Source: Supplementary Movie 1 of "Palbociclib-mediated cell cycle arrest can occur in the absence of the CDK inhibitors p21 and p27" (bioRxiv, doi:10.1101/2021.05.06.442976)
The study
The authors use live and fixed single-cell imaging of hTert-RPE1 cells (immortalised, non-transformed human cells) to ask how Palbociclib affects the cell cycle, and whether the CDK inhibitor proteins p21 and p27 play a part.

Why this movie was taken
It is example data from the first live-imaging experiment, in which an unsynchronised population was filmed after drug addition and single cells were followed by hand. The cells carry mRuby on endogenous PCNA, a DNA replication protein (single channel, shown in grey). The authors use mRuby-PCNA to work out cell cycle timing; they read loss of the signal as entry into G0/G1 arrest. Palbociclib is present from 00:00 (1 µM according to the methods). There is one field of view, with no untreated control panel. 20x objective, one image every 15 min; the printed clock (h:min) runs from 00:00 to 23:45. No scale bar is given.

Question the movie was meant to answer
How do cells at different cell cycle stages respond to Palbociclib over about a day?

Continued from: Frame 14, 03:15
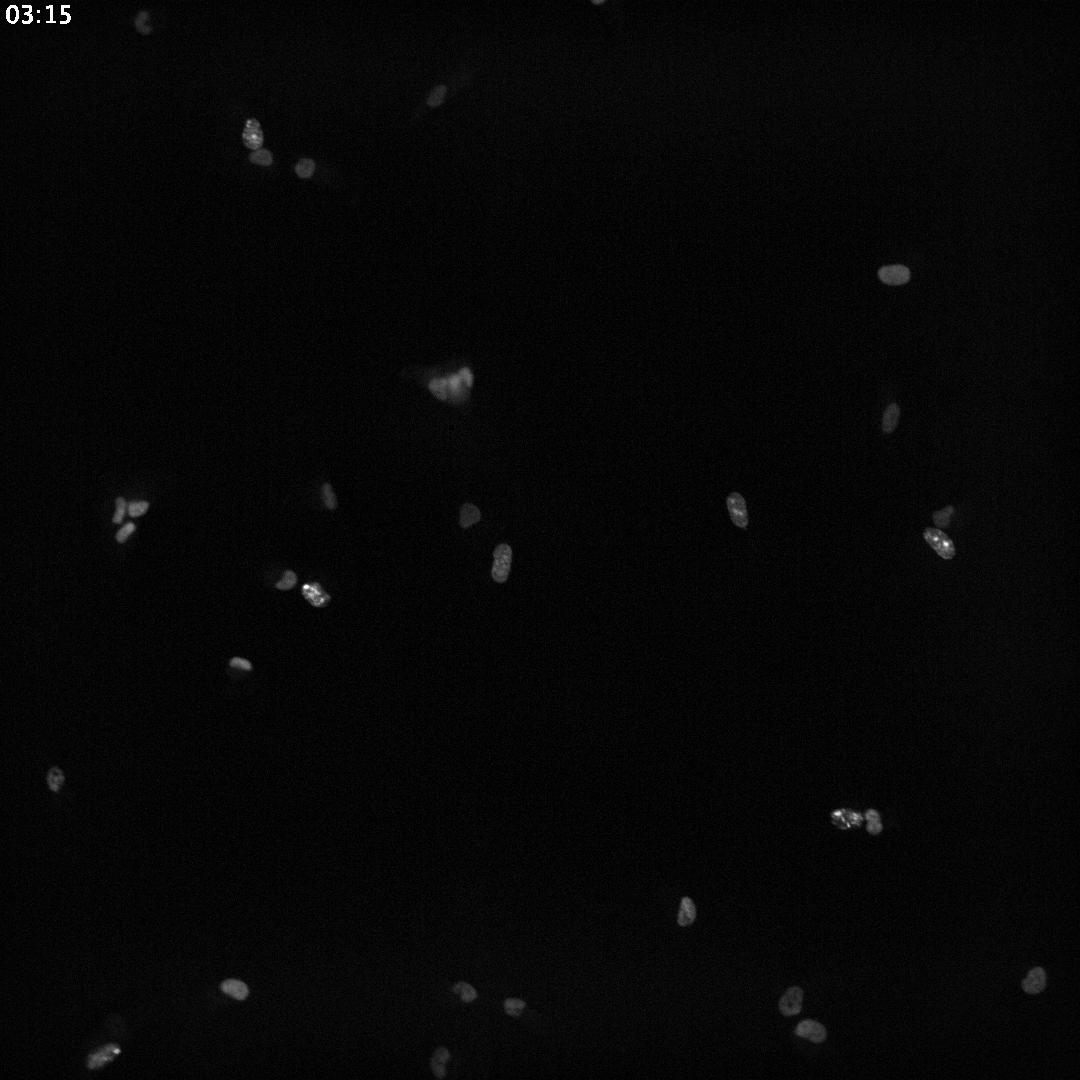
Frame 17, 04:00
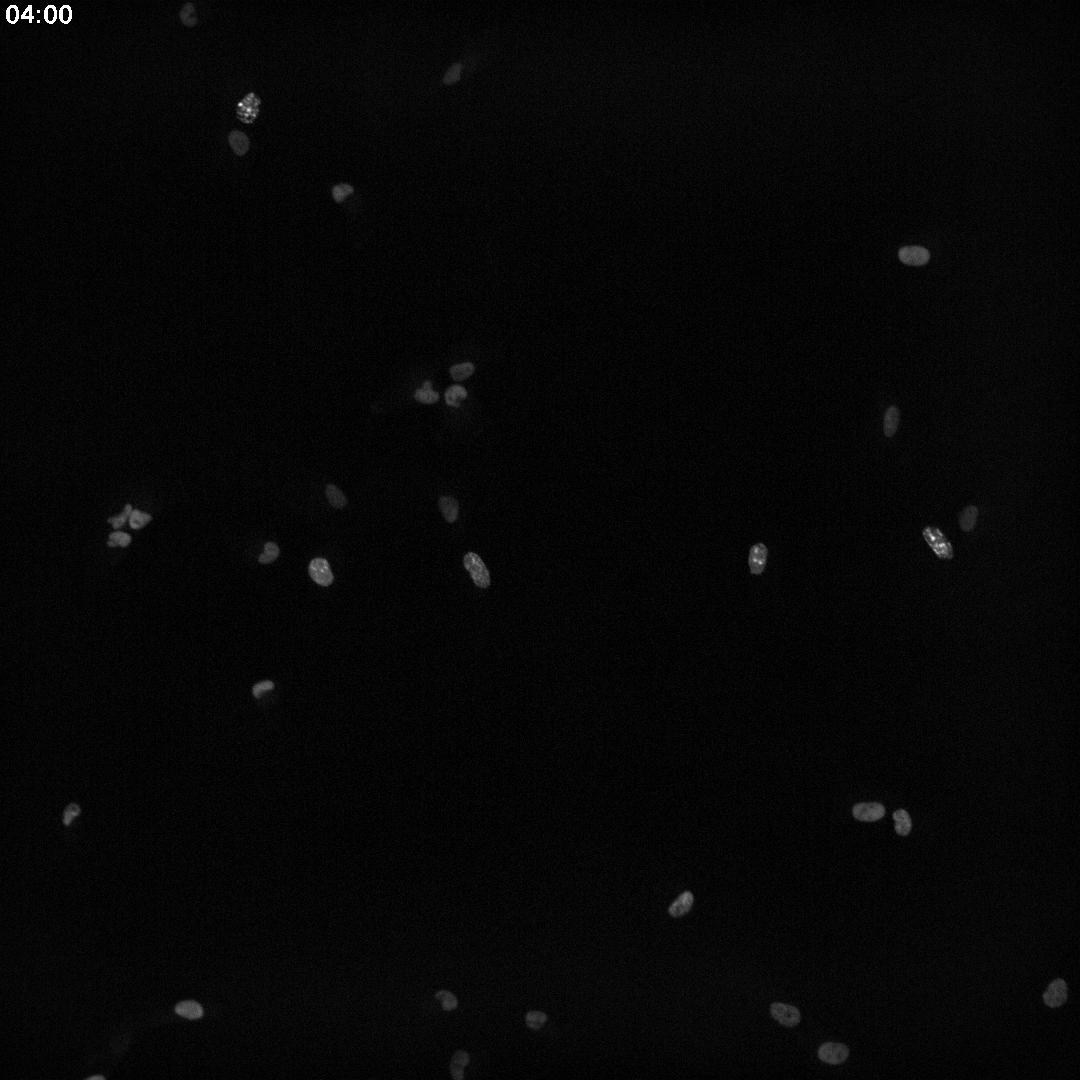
S phase is still finishing without CDK4/6 activity, since Palbociclib has not removed the CDK2 activity and licensed origins that committed cells rely on. The punctate nucleus at lower right keeps only a few foci at 03:30 and is even by 03:45. The one near the 00:15 sisters holds strong foci until 03:45, then becomes almost even by 04:00 with one or two residual spots, so it is probably at the S/G2 boundary. Two nuclei at right retain a few large foci and are probably still copying late heterochromatin.

No further cell enters mitosis, and the cells that recently finished replication remain in G2, which usually takes several hours.

The central cluster separates by 03:30 into three nuclei whose haze fades, supporting two new daughters beside an older one. One far-left nucleus is now branched, perhaps squeezed by neighbours or misassembled. Some G1-like nuclei are dim, but none clearly loses PCNA.

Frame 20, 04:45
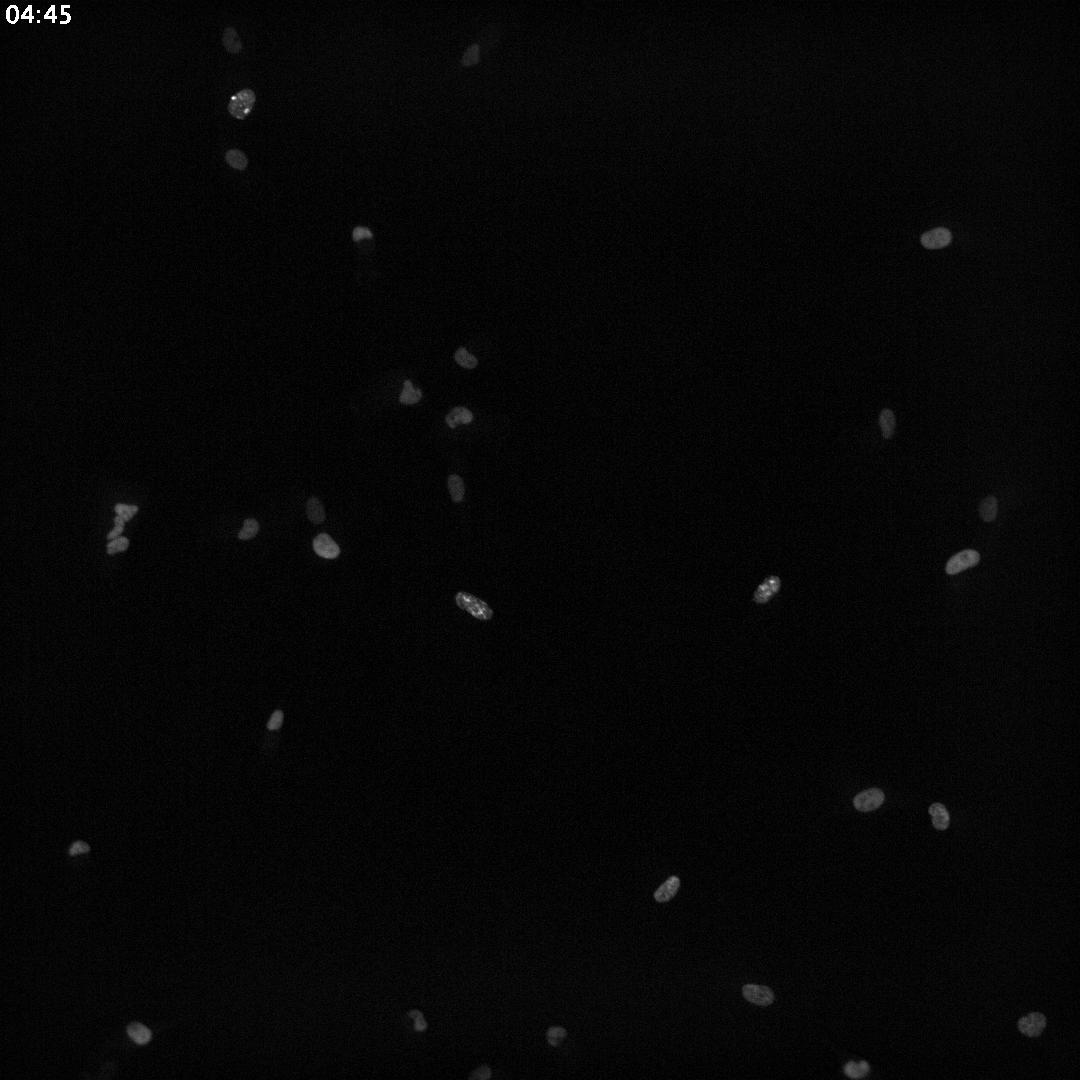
Replication is moving through its late programme in cells already in S phase, so Palbociclib is stopping neither ongoing forks nor S-phase completion. One of the two right-hand nuclei thought to be in late S keeps its foci at 04:15 but is even by 04:30 and stays so, fitting PCNA unloading and entry into G2; the other still has large foci. The nucleus near the 00:15 sisters has lost its residual spots, supporting the S/G2 reading. At upper left, many foci give way to a few bright ones, some near the nuclear edge, while the central nucleus shifts from fine grain to coarser foci. Both probably reflect a move into later-copied chromatin.

No cell divides, but S phase is probably also beginning. Three nuclei toward the lower right, grainy or even at the start, have gained about a third to a half more total PCNA since 01:00, two of them rising only from about 02:00. With this reporter in RPE1 cells, such a rise marks S-phase entry even where early foci cannot be resolved (PMC5464964). They were probably already committed in late G1 when the drug arrived, or just inside S. The daughters show no such rise.

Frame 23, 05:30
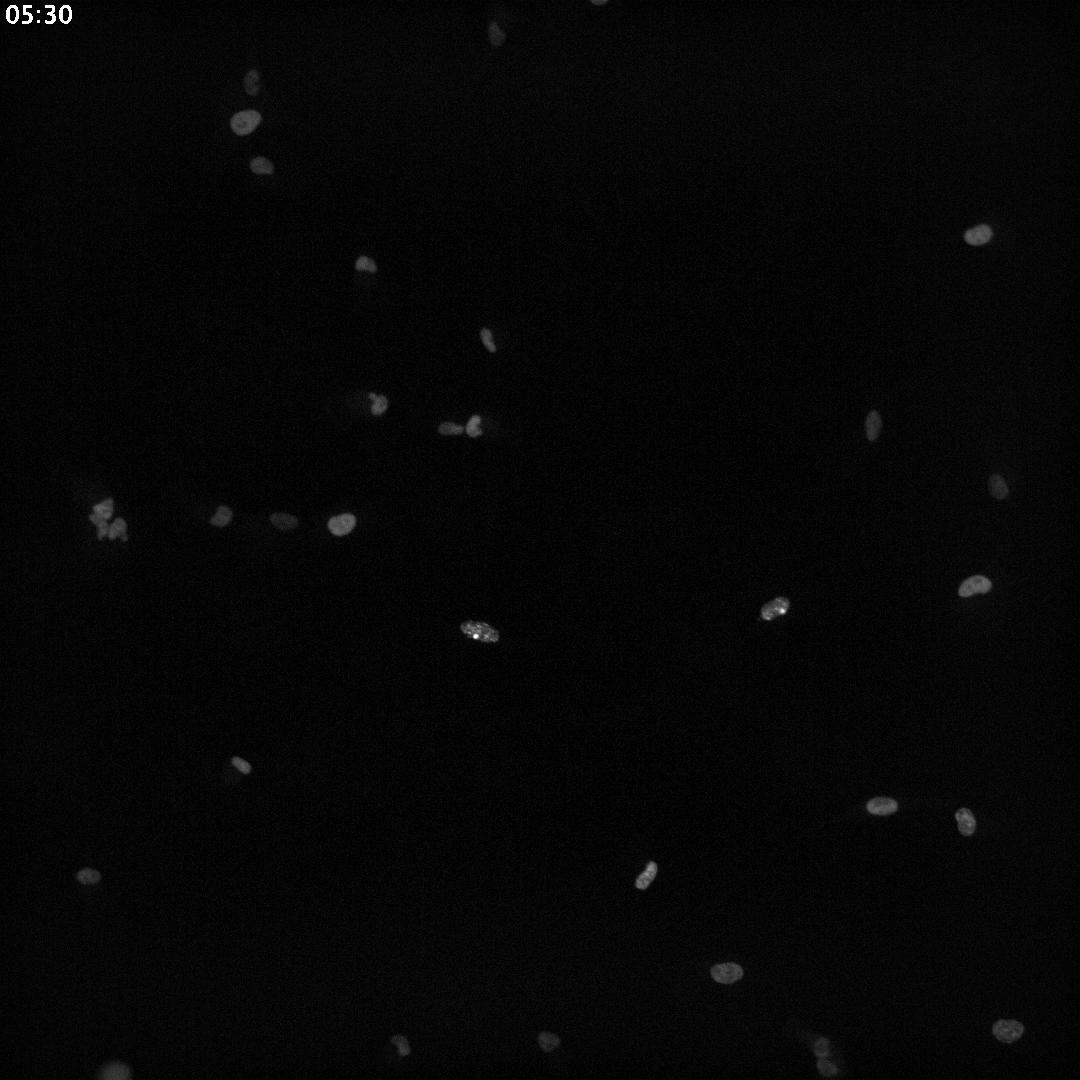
Two more G2 cells have entered mitosis after about five hours in Palbociclib, so CDK1–cyclin B activation still proceeds. At the bottom edge toward the right, a cell with an indented nucleus at 04:45 goes round and diffuse by 05:00, then becomes two bodies by 05:15, now dim, compact daughters. At the bottom left, a bright, even nucleus persists until 05:00, but by 05:15 its PCNA fills a soft round cell, still undivided at 05:30. This is the lower-left cell that lost its foci around 03:15, so its G2 lasted only about two hours.

S phase is also finishing: the upper-left nucleus with a few bright foci is even by 05:00, fitting PCNA unloading. The central and right-hand replicating nuclei now concentrate PCNA in a few large foci, probably while copying late heterochromatin.

The earlier daughters remain even and foci-free, and those followed since about 03:00 have lost roughly a fifth of their total nuclear PCNA. PCNA also slips in even G2 nuclei, so this may be ordinary turnover, or bleaching, once synthesis stops; slow normal G1 cannot yet be distinguished from arrest.

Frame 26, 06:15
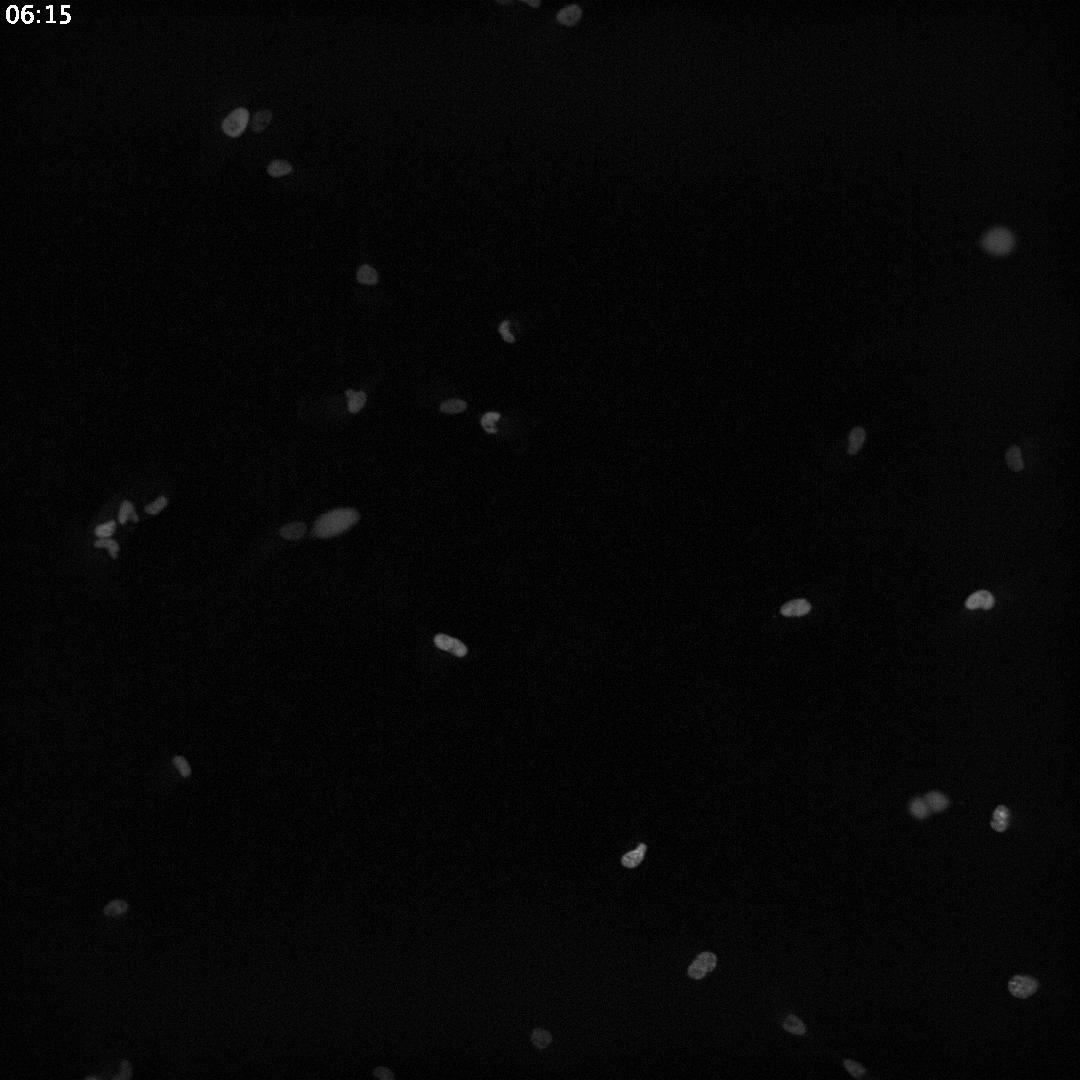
Palbociclib-treated cells are draining out of S and G2 through mitosis. In the lower-right pair, one nucleus compacts by 05:45, its PCNA is diffuse by 06:00 and two bodies appear by 06:15, so rounding to anaphase took about half an hour. Two more cells have just lost their nuclear envelopes at 06:15: the one near the 00:15 sisters, whose PCNA fills a still-elongated cell, and the upper-right one, already round. They finished replication around 04:00–04:45 and 03:00, suggesting G2 lengths of roughly two to three hours. The bottom-left mitotic cell has probably divided at the field edge.

The last two nuclei with large late-S foci become even, the right-hand one by 05:45 and the central one by 06:15, so both have probably entered G2. Three grainy nuclei toward the lower right are at an earlier stage: their PCNA now stands about 60–70% above its level at 01:00, as expected while S-phase genes are on. No G1 daughter gains PCNA or foci, which fits a block at S entry without proving it.

The fourth nucleus at the far-left cluster migrated in; it was not born there.

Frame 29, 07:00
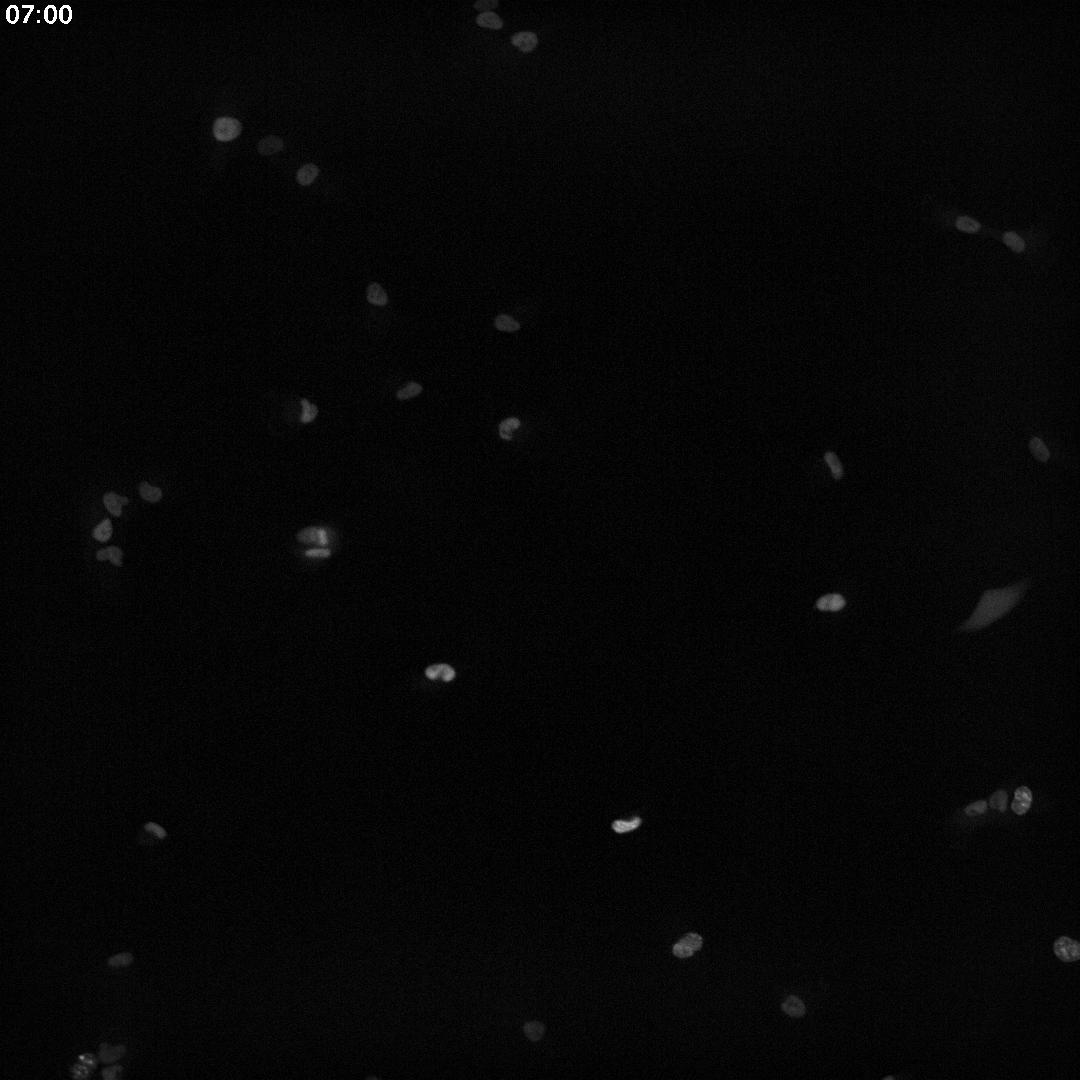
Committed cells keep flowing through mitosis seven hours into Palbociclib, adding more newborn G1 cells that must now decide without CDK4/6. The upper-right cell reaches two bodies by 06:30; by 07:00 its daughters have compact nuclei, with faint cytoplasmic PCNA as they re-import the protein and respread. The cell near the 00:15 sisters rounds up at 06:30 and is several crowded bodies by 06:45, probably two daughters overlapping an older neighbour. At right, a bright nucleus persists until 06:45, then its PCNA fills a still-spindle-shaped cell by 07:00, so its envelope has probably just broken down before rounding.

The lower-right daughters have re-formed nuclei much dimmer than their replicating neighbour, which still carries foci. The grainy nuclei toward the bottom also remain textured, so some S phases continue; one, now with visible foci, is migrating out at the right edge. A punctate nucleus newly visible at bottom left probably migrated in, beside two dim nuclei that may be the daughters of the earlier mitosis. The older G1 daughters gain no foci, and those followed since about 03:00 have lost about a third of their total PCNA, as if it is no longer replaced.

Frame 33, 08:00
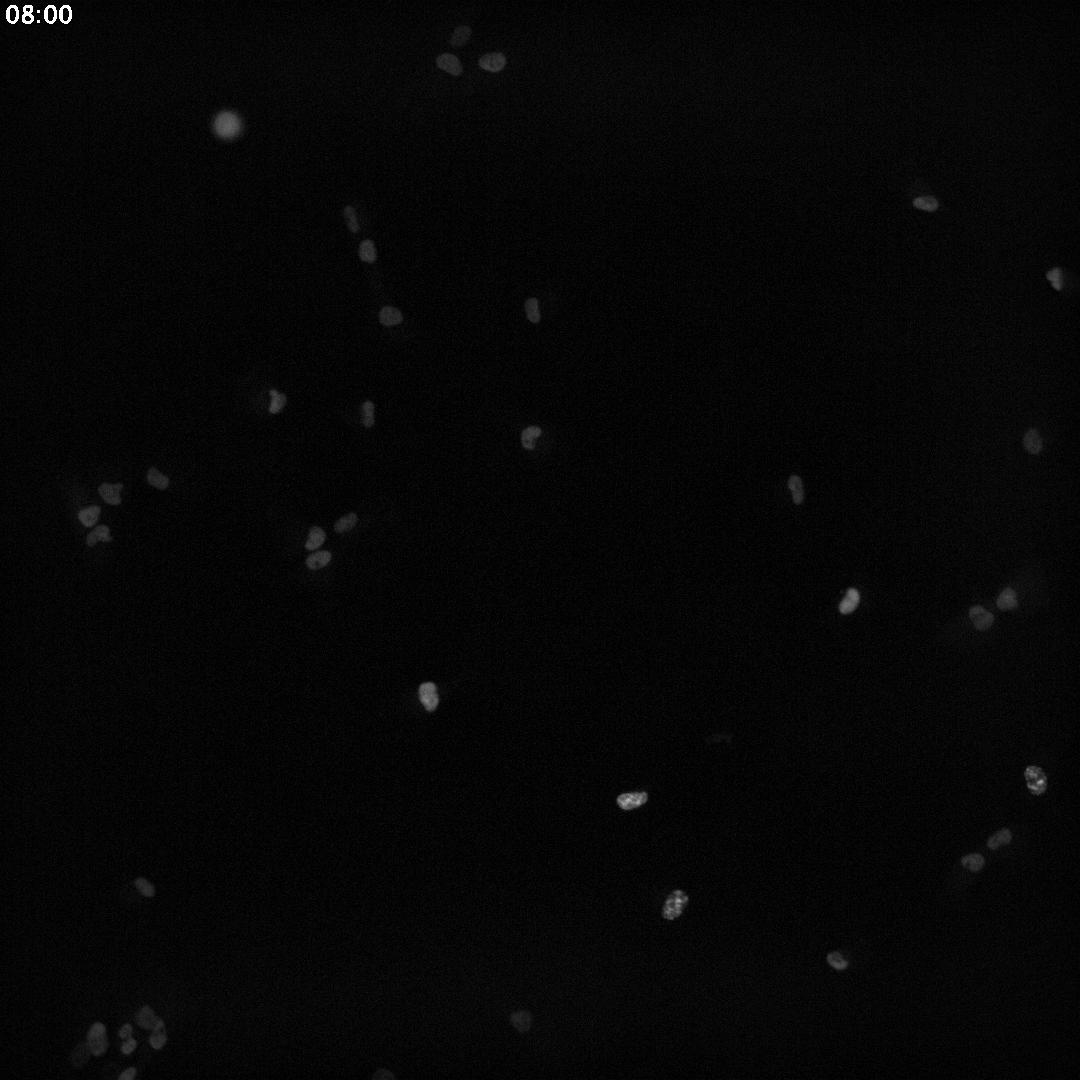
Palbociclib leaves both mitosis and ongoing replication running after eight hours. The right-hand cell rounds up by 07:15, divides by 07:30 and has two compact nuclei by 07:45, so about half an hour separates envelope breakdown from two daughters. The bright upper-left cell follows: its nucleus contracts until 07:30, PCNA floods a polygonal cell at 07:45, and the cell is round by 08:00. If it is the one that lost its foci around 05:00, its G2 lasted under three hours.

Three replicating nuclei toward the lower right develop coarser, brighter foci, probably as forks move into later-copied chromatin. The bottom-left punctate nucleus becomes almost even, perhaps ending S phase. The central cluster separates into three nuclei, supporting two daughters beside an older neighbour.

No daughter convincingly starts replicating; the oldest are nearly eight hours into G1, so a block looks likelier, though slow G1 remains possible. Instead of rising, PCNA in daughters followed since about 03:00 has fallen by some 40% in total. Flattening cannot explain a drop in the whole-nucleus total, though bleaching may add to it.

